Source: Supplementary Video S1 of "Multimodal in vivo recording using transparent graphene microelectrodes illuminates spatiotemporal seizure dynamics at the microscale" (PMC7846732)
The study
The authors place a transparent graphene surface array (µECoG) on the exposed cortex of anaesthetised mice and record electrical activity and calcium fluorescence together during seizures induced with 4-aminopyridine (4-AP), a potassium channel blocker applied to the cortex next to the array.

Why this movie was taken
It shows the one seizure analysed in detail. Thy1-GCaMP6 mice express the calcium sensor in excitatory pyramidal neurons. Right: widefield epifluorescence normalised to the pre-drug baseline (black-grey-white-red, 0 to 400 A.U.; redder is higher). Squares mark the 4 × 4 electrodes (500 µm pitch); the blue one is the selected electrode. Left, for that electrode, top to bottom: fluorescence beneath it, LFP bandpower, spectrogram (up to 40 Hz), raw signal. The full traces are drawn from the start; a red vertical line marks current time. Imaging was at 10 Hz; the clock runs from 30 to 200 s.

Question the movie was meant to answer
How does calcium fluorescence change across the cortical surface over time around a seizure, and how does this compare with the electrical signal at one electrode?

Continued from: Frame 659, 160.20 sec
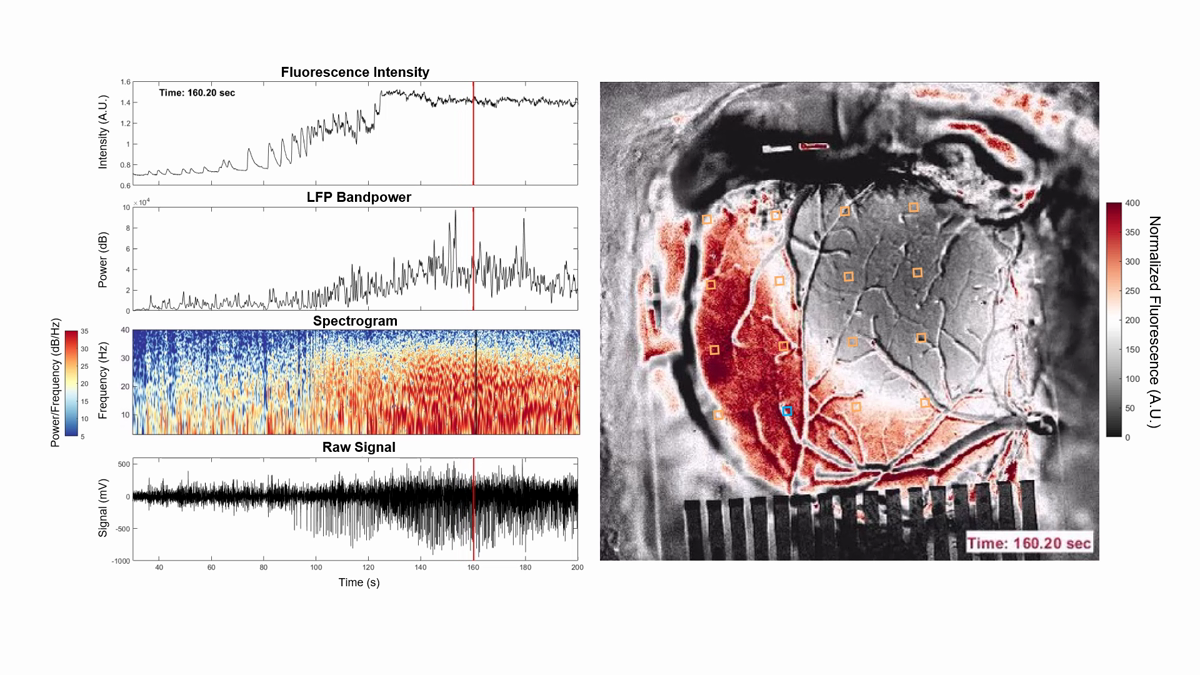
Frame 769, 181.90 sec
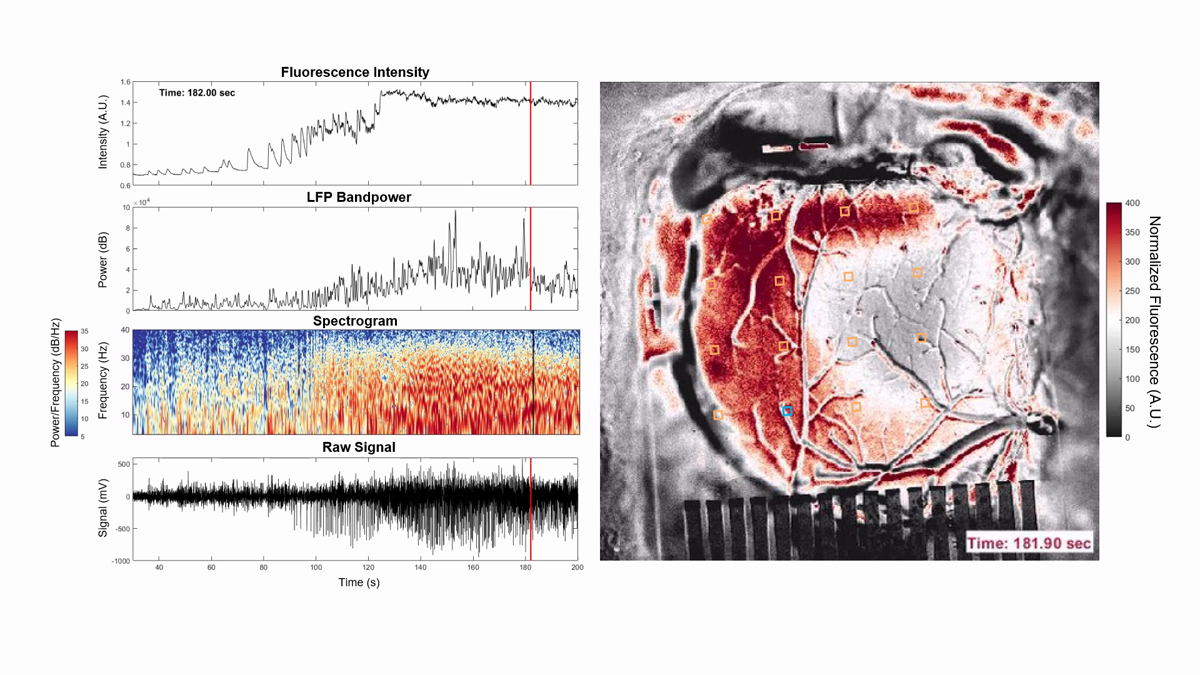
Pyramidal cells along the upper margin of the array are now recruited into the seizure, which wraps around the far cortex instead of crossing it. The top of the outermost two columns climbs first, to the top of the scale. Strong calcium elevation takes in the top second-column electrode by 167.7 s, has crossed the large vessel to the top third-column electrode by 170.7 s, and reaches the top fourth-column electrode by about 178 s. It then changes little. That is roughly 1 mm in 10 s; timed by the half-rise at each place, the wave runs nearer 0.18 mm/s. Both are faster than the earlier creep, and the directed path suggests strong local connections, weaker inhibition or more 4-AP there. Spreading depolarisations travel at about 3–6 mm/min [PMC10912118], and these estimates lie at or above that range. A synaptic seizure front is therefore favoured, but not established without a trace from this edge.

The enclosed middle cortex rises only moderately, probably under converging synaptic drive while inhibition still resists. Fluorescence at the selected electrode stays near 1.4, and bandpower spikes briefly near 179 s and then falls, so neither trace reports this distant recruitment in any obvious way.

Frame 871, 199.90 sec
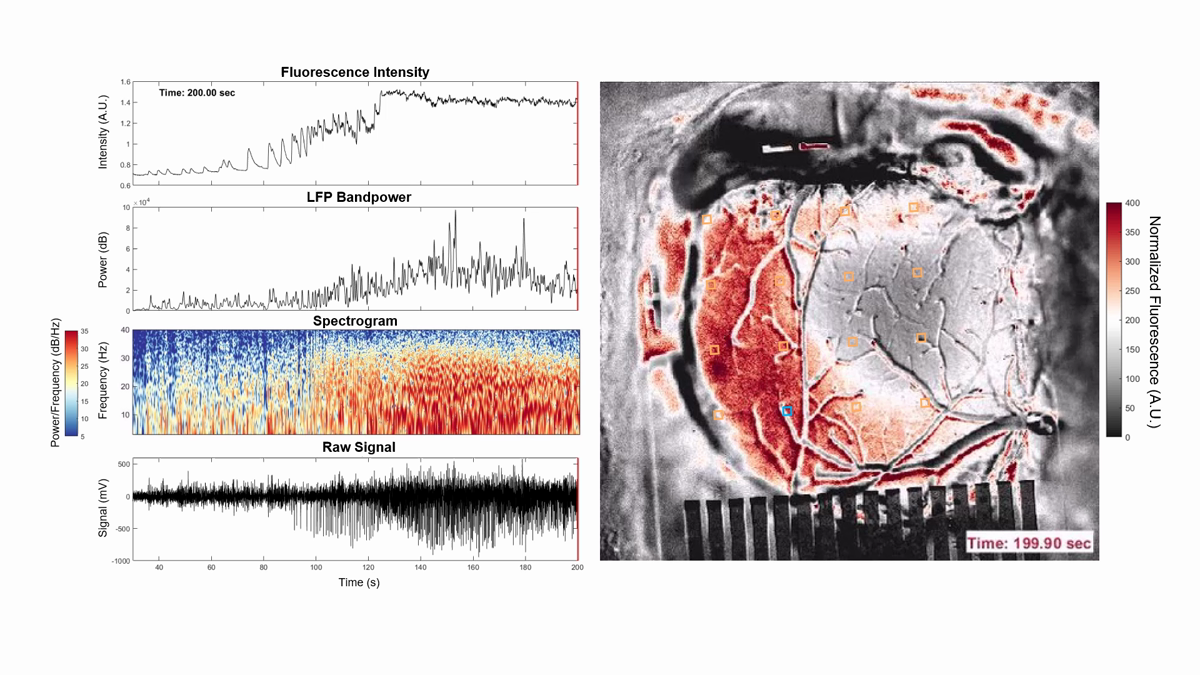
Pyramidal cells in the most recently recruited cortex quieten in the order in which they were recruited, while the older territory around the focus keeps seizing. Along the upper margin, calcium has fallen halfway from its peak by about 184 s at the top of the outermost two columns, by about 188 s at the top third-column electrode and by about 191 s at the top fourth. The decline moves along at roughly the pace of the advance, so each place was strongly active for about 17 s. The enclosed middle cortex falls too, probably because its synaptic drive wanes, although light-absorbing blood could contribute.

A raised band of fixed duration that travels along the cortex suggests that each patch stops by its own clock, probably as calcium-activated potassium currents, inhibition or depolarisation block take hold. A passing wave of spreading depolarisation would also leave such a trailing edge, so it stays possible here. The margin settles at a level still above its state before recruitment.

The focal core persists, and fluorescence at the selected electrode stays near 1.4, while bandpower drifts down to about 2–3 × 10⁴ with a brief rebound near 196 s. Calcium there remains high as field power weakens, so the seizure is contracting, but it has not ended by 200 s.

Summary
By blocking potassium channels, 4-AP probably broadens spikes and boosts transmitter release, so pyramidal cells excite one another until inhibition gives way. GCaMP6 reports the resulting calcium load. From about 36 to 49 s, brief calcium events recurred across the whole field, including tissue beyond the exposed cortex. From 52–57 s a focus beside the outermost electrode column rose above them, and its bursts at 64–87 s spread past the selected electrode to the second column and beyond, with recovery becoming less complete. From 91 s bursts came ever closer together and merged by about 98–101 s, still waxing and waning, with a deep trough at 115 s. In two steps, at 122.4 and 124–125 s, the territory jumped together to a high calcium plateau, and its border then crept up the outermost column. Brief widespread volleys continued, near 137 and 141 s for example, while far cortex climbed slowly. At about 167–178 s a wave of strong calcium ran along the upper margin, and from about 183 s it subsided in the same order, whereas the older territory remained strongly elevated at 199.9 s. The movie therefore shows build-up, sustained seizure and partial contraction, but not termination.

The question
The movie answers this partly. The calcium course is clear: widespread brief events, then an emerging focus (57.20 s), enlarging but recovering bursts (74.90–86.90 s), accelerating and merging bursts (by 108.70 s), abrupt whole-territory elevation (124.40–124.90 s), creeping and later marginal spread (136.70–181.90 s), then ordered retreat along the margin (199.90 s). The display floor and ceiling hide small rises in inner cortex early on and changes in the core later. At the selected electrode, both signals rise overall, but not in proportion. Fluorescence reaches about 1.0 while bandpower stays modest, then steps to 1.5 by 125 s. Bandpower peaks near 153 s and is much lower by 200 s, while fluorescence stays near 1.4. With one trace and slightly offset clocks, the movie cannot establish precise delays or how distant calcium relates to local field activity. It shows one seizure.

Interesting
1. Field power falls late while calcium at the selected electrode stays high. Firing may lose synchrony, or calcium clearance may slow. The mismatch is clear, its cause uncertain. Unit recordings with a lower-affinity sensor and haemodynamic correction would separate these.

2. Late recruitment runs along the upper margin, bypassing middle cortex, and each place recovers about 17 s later, in the same order. At roughly 0.1–0.18 mm/s it lies at or above the usual 3–6 mm/min of spreading depolarisation [PMC10912118], so a seizure front with local termination is more likely, but a depolarising wave remains possible. The sequence is clear; I have low confidence in the mechanism. DC-coupled recordings at the margin, with interneuron imaging or local GABA-receptor block in the middle cortex, would test it.

3. The early events, and the volley at 137.2 s, brighten tissue far from the focus about as much as tissue near it. Cortex-wide bursts of the anaesthetised brain [PMC7835516] may therefore set the background on which the focus grows, and perhaps trigger some of its bursts. I am moderately confident that they are widespread, less so of their cause. The same map before 4-AP, without the display floor and with a contralateral electrode, would show whether they precede the drug.

